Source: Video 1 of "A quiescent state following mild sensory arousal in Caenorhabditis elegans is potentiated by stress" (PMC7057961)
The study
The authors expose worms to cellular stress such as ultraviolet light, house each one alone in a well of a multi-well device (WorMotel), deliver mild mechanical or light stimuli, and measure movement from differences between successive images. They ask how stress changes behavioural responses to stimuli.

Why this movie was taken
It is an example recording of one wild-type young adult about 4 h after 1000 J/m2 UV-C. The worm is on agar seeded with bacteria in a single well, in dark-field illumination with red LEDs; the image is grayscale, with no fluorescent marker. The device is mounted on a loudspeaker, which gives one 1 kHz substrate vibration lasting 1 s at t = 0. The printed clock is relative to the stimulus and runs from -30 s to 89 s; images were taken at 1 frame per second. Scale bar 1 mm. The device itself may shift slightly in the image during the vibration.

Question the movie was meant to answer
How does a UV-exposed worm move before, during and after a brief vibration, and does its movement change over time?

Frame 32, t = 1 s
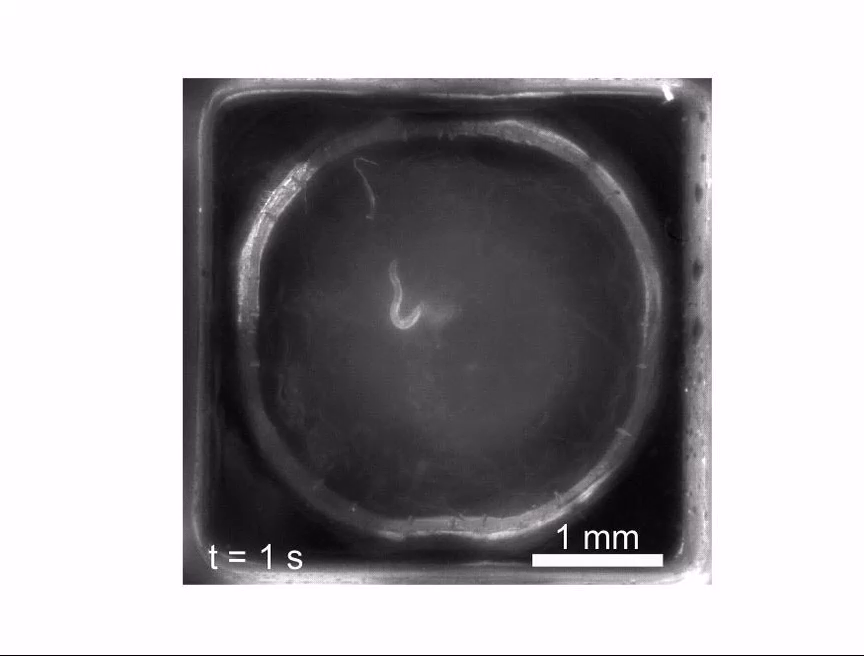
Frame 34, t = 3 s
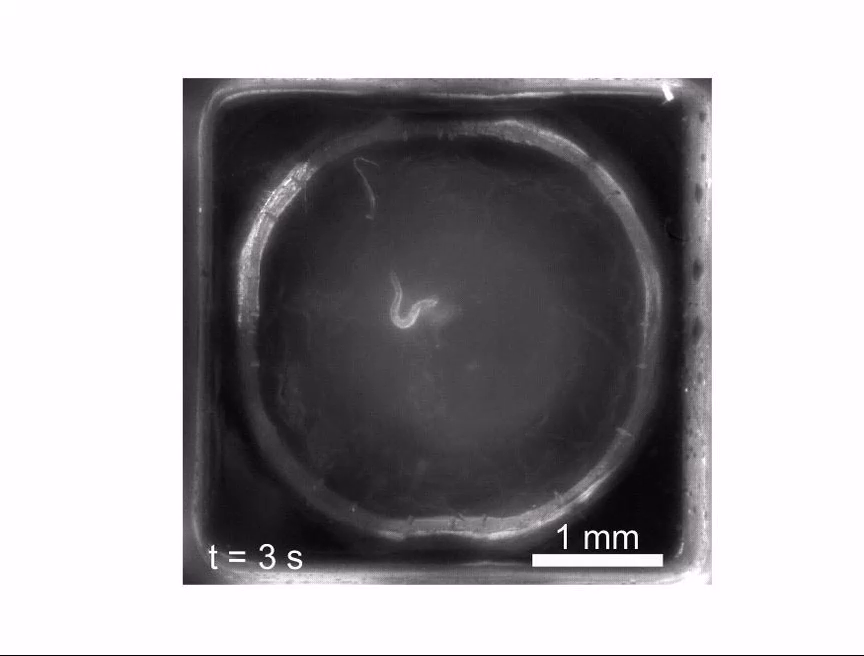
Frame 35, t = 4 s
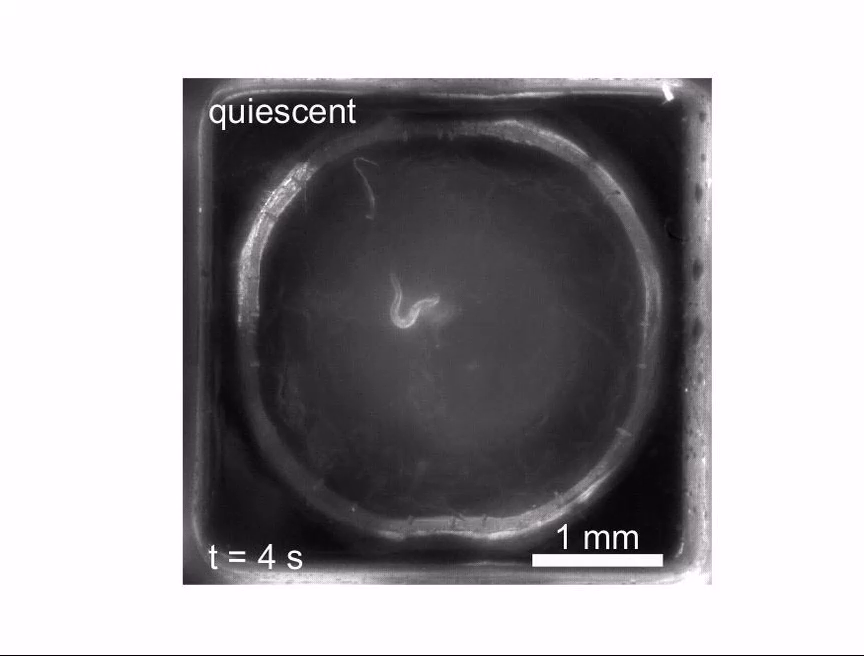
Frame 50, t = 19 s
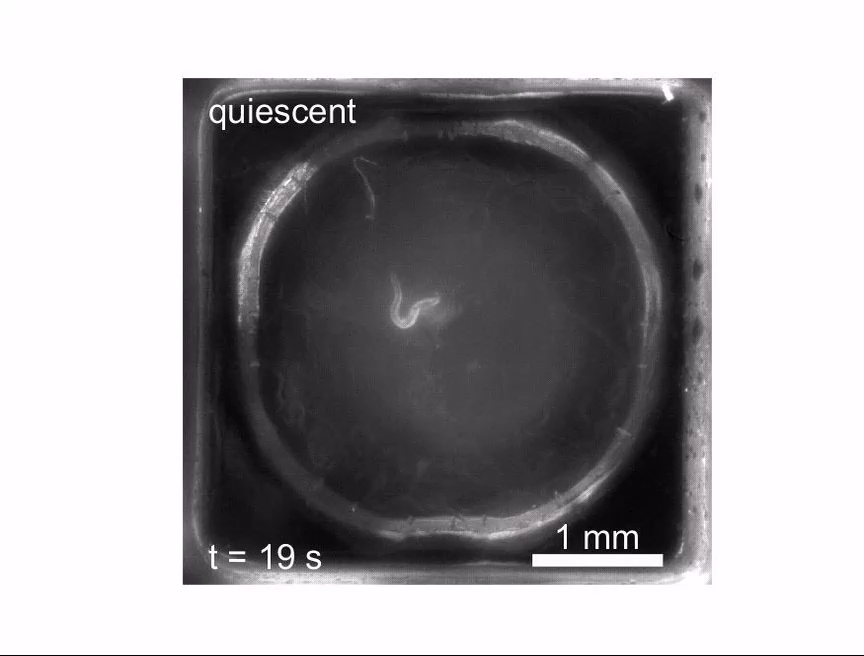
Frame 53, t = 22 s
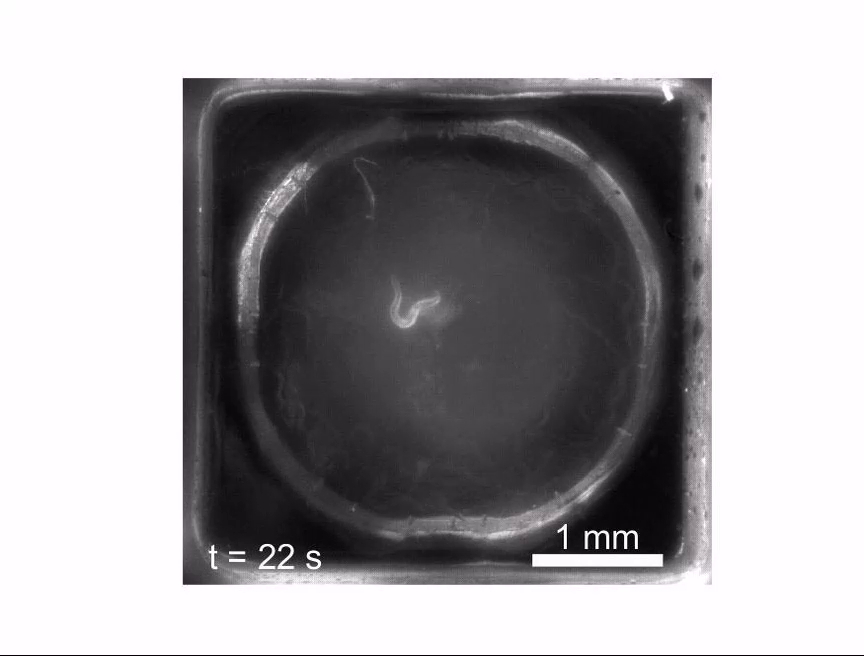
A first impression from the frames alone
After about 16 s of stillness the worm restarts in the same direction as the vibration response. Frames: the patch end leads from 1 to 3 s. After the stillness the creep (21 to 27 s), the slow crawl (32 to 37 s) and the next bout (41 to 46 s) all continue that way along the same track, and the direction flips only near 46 s. Inference: quiescence may suspend motor output without resetting the command state, so an interrupted reversal resumes where it stopped. A retained bias in AVA/AVB activity, or posture and proprioceptive feedback from the frozen bend, could hold this memory. If the patch end is the head, it would only be ordinary forward crawling resumed after a pause.

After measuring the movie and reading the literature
Worm backs up again after freezing mid-retreat
One UV-stressed worm that retreated from a vibration and froze for about 17 seconds then moved again the same way along the same track, but the paper's own chart of other worms gives no sign that direction before a freeze predicts direction after it.

A wild-type worm, about four hours after UV, is shaken for one second. It retreats, freezes, and later moves again. The first reader noticed that it restarts the way it was going when it stopped, and suggested that the freeze suspends movement without erasing the command. The tests that claim needs, many restarts in UV worms and recordings from command neurons, are not available here.

The observation holds for this one event. Along a fixed track the rear end moved about 32 px (0.25 mm) in the response, then both ends stayed within about 2 px through frames 36-52. Registration found no shift in 14 of 14 quiet tests. Movement resumed the same way: a creep, a short crawl, another rest, and a bout in which both ends advanced 20 px. At frames 77-78 it flipped and the other end took a new course. Compression flicker also appears in an empty region and is far too small to explain this. Mid-body texture gave smaller shifts and, at one low-correlation interval, a contrary one.

The rear end carries a long dim stretch, as expected of a pharynx, like the leading end of the crawling worm in Video 2, and it leads the later turn. I infer that the patch end is the tail and the worm reversed both before and after the freeze.

The memory interpretation is not supported. Video 3, the only other movie that can test it, shows a slight drift forward, a small reversal, then sustained travel opposite to the response. Video 5 is labelled paused, reverse, forward, without showing what came before. Supplementary Fig. S14a charts forward, reverse and pause after the same vibration in EGF-overexpressing worms. By eye, 14 of 18 legible restarts were reversals: 8 of 11 after reversing and 6 of 7 after going forward. Three of those seven were only forward flickers after a reversal, and five recordings with a hidden earlier state split two reverse to three forward. So the chart shows no sign of memory, but it is a weak test: small raster, unblinded, six animals, another treatment.

A simpler account is that worms often leave this freeze by backing up. Worms stopped by light-driven RIS, a neuron the paper finds PRQ requires, often resume with reversals before going forward (PMC6736843). Whether RIS did so here is untested. Chance and posture bias remain possible.

The paper's text, as searched, does not discuss restart direction, though S14a displays it. Figs 2-5 were not opened. The deciding test is blind scoring of the S14a records, and of UV worms, against spontaneous pauses.

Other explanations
A. Retained reversal command or motor memory (first reader). For: same track, and about 33 px more backward travel followed by a turn, as in Video 2's uninterrupted reversal and turn; 8 of 11 reversing recordings in S14a restart in reverse. Against: so do 6 of 7 last seen forward; Video 3's sustained restart is opposite to its response. About 12%.
B. Posture or proprioceptive bias from the frozen bend, or an easy path along an existing track. Not tested. About 10%.
C. Chance between two directions. A single trial cannot exclude it. About 17%.
D. Patch end is the head, so it resumed forward crawling. Against: dim head-like stretch at the other end, and that end leads later. About 5%.
E. Device shift, drift or compression. Against: control region quiet, ends steady within about 2 px in the stillness, later moves of 20 px. Under 1%.

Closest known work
PMC6736843 (opened), the nearest: RIS photoactivation stops worms with posture held; afterwards a significant proportion resume by reversing, then go forward. Same: stop, held posture, reversal, forward. Differs: a 10 s artificial stop, here one natural freeze of about 17 s after a vibration. What is left as new is only the natural setting: one worm here plus an unanalysed pattern in S14a.
PMC10471498 (opened): mouse Chx10 brainstem neurons give pause-and-play arrest, movement continuing from where it stopped. Same idea as the first reader's memory; different animal, short arrests, many trials.
PMC7053779 (abstract only): locomotion neurons including RIM help activate RIS for sleep.
PMC8570696 (abstract only): RIM stabilises reversals and forward runs.

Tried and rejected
Automatic skeletons failed at the tight bends and over the bright patch, so I used a fixed-track kymograph. Texture registration gave smaller and partly contrary shifts. S14 is not in the sandbox and could not be digitised; it was read by eye. Early Video 3 crops cut the worm off and were redone. Six literature searches found no paper testing restart direction after quiescence; that is a limited search.

